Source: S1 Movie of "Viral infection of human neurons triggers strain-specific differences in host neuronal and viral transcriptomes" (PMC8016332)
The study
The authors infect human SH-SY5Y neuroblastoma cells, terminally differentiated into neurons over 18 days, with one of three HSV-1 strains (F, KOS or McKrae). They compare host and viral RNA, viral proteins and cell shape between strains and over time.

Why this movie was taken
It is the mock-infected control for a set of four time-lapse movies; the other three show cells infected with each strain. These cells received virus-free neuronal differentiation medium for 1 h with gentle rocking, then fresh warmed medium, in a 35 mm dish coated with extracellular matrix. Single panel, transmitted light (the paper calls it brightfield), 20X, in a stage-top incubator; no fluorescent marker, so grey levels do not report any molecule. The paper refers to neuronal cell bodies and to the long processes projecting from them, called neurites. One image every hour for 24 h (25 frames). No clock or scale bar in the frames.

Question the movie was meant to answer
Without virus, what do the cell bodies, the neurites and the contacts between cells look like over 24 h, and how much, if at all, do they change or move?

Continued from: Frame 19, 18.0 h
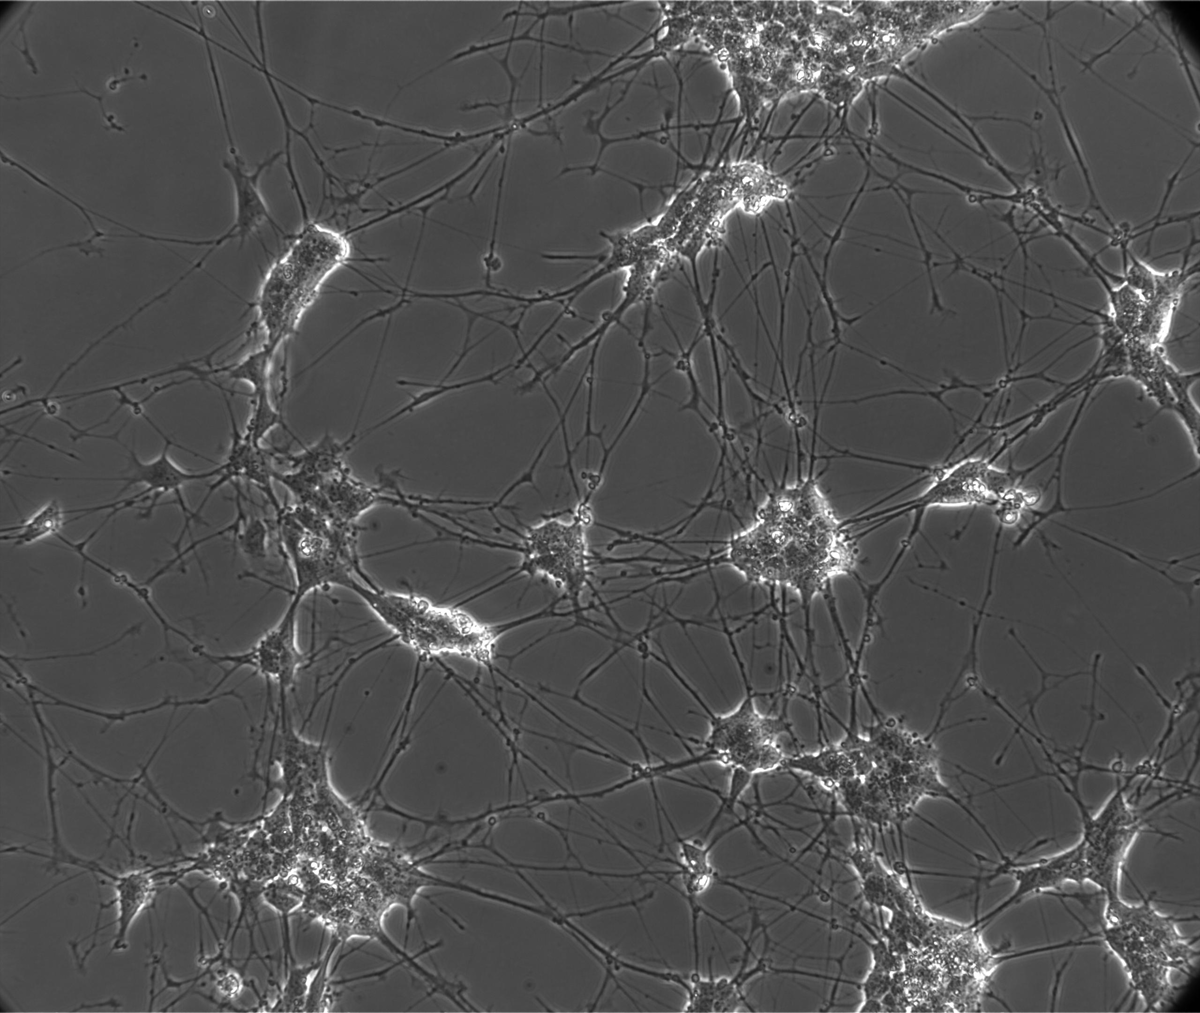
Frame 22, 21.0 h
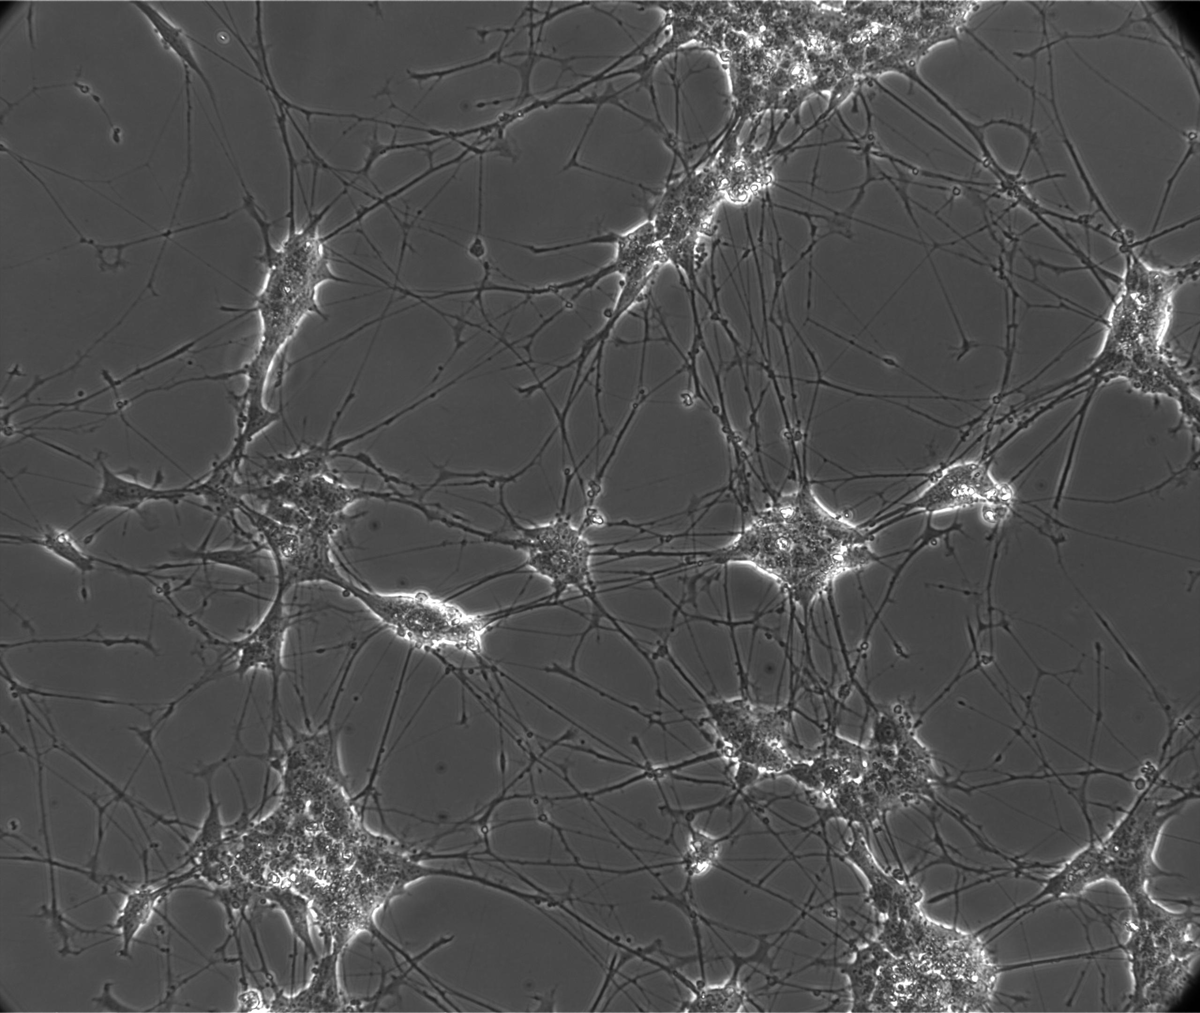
The neurons are re-anchoring islands that had rounded up, so contraction here is again a reversible balance between cell tension and adhesion. The upper-left island stays a smooth sausage at 19 h, then becomes flatter and spiky by 20–21 h as short processes grip its margin. The central island also turns from rounded to star-shaped, its edges bowing inward between neurite bundles, as expected if the bundles pull on it. The cord's upper end and the large island above it nearly close their gap, while somata loosen at the cord's lower end. The large lower cluster does the opposite: its tapered arm toward the chain ends bluntly by 20 h, leaving only neurites across the gap.

One soma shows sustained, directional migration: the cell above the upper-left island stretches into a spindle by 19 h and travels to the top edge by 21 h, probably using neurites as its track. Left of the chain, two cells elongate outward, and one ends in a fan. The lower-right island's side arm shortens, but its bridge to the island below holds.

The refractile clumps persist without obvious spread to neighbours. The right-hand spheres draw in against their island, and the low clump begins a slow shift toward the island above it by 20–21 h.

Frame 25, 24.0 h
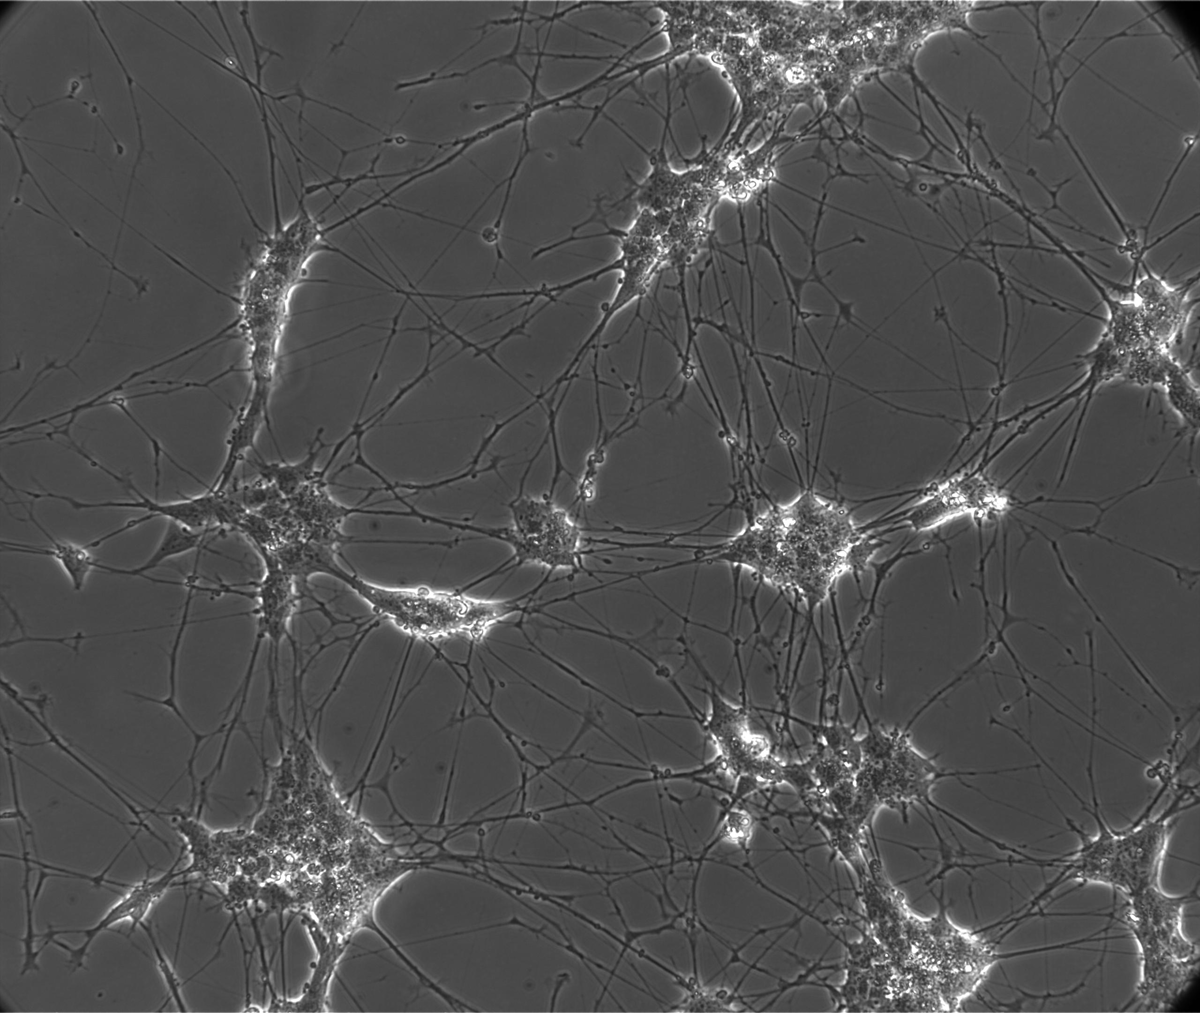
The neurons end the day still exchanging attachments, now mostly drawing somata back toward neighbours. Left of the chain, the outstretched cells, including the fan-tipped one, pull in by 23–24 h while processes trail outward; the soma hanging below the chain joins its lower end. The cord's lower end closes the gaps between its loosened somata. Extension continues elsewhere: the satellite cell beside the large lower cluster stretches into a spindle by 24 h.

The low refractile clump, already creeping toward the island above while joined to it only by thin neurites, moves about twice as far per hour from 22 h. The island reaches down at 22 h, a thick process joins them by 23 h, and by 24 h this process has shortened and the clump lies closer. A surviving cell may be migrating, or neurites and then the process may be dragging a dying one. A bright rounded body also appears in that island by 23 h, its fate unknown.

Over 24 h without virus, somata migrate, neurites rebranch and contacts turn over, but most islands and their connecting web persist. The islands cover roughly a fifth less of the dish than in the first hours, whereas thin neurites occupy the same share of the open space. Local rounding or retraction alone would therefore be weak evidence of infection.

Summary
Differentiated SH-SY5Y neurons form islands of somata linked by neurites. Adhesion between cells, grip on the matrix and, probably, actomyosin tension seem to set the layout. In the first 3 h the large lower cluster gathered in a loose arm. By 6–9 h single cells were travelling between groups, some along neurite cables, while extensions formed and withdrew within an hour or two. From 12 to 18 h the compaction continued: the cluster's slit nearly closed by 13 h, the central island rounded up, and the upper-left island shortened abruptly between 17 and 18 h. By 21 h both islands had become spiky or star-shaped again, consistent with renewed anchorage or pulling by neurite bundles.

A net trend underlies this exchange. Dense soma areas covered a near-constant share of the dish until about 9 h, then shrank by roughly a fifth by 24 h. The open chain became one compact island, and several separate groups became joined by bridges of somata. Thin neurites kept the same share of the open space, so the network coarsened without thinning out. Two refractile clumps suggest scattered, local cell loss.

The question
Without virus, somata stay mostly in islands but slide, spread, round up and sometimes migrate. Neurites remain abundant and connected while individual ones retract, rebranch or shift. Contacts turn over, with net compaction and joining of islands (0, 12 and 24 h frames). Much single-cell change reverses, as at the large cluster's extension (3–4 h) and the upper-left island (17–21 h).

The movie answers clearly for island shape and neurite abundance, and partly for the rest. Hourly images lose fast neurite events and some cell identities, only one field is shown, and transmitted light cannot identify synapses or confirm death. The F- and McKrae-infected movies set the contrast: nearly all islands round into compact masses, their area about halving, and the neurite share of open space falls by half or more, much of it by 9–12 h. Slow compaction is thus shared; speed, field-wide rounding and neurite loss are not.

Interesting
First, islands join through bridges of somata: the upper-left island's tail reaches the chain by 14 h, and the lower-right island links to the one below (16–18 h). In rat hippocampal cultures on Matrigel, clusters also merge, and tension in straight neurite bundles was proposed as the cause (PMC3222678). I am confident of the joining here, not its cause; blebbistatin, cadherin blockade or cutting neurites by laser could test it.

Second, some cells migrate along cables and change partners, such as the left-edge soma, which leaves its cable, visits the upper-left island and reaches the top edge (9–21 h). They may be incompletely differentiated. Movement is clear, identity unknown; sparse nuclear labelling with tracking, then staining for neuronal and proliferation markers, would help.

Third, the low refractile clump starts toward the island above at about 20 h and speeds up around the time a thick process joins them (22–24 h). Neurites or the process could be pulling a dying cell, or the cell could be migrating. I am unsure; a viability dye with imaging every few minutes would distinguish these.

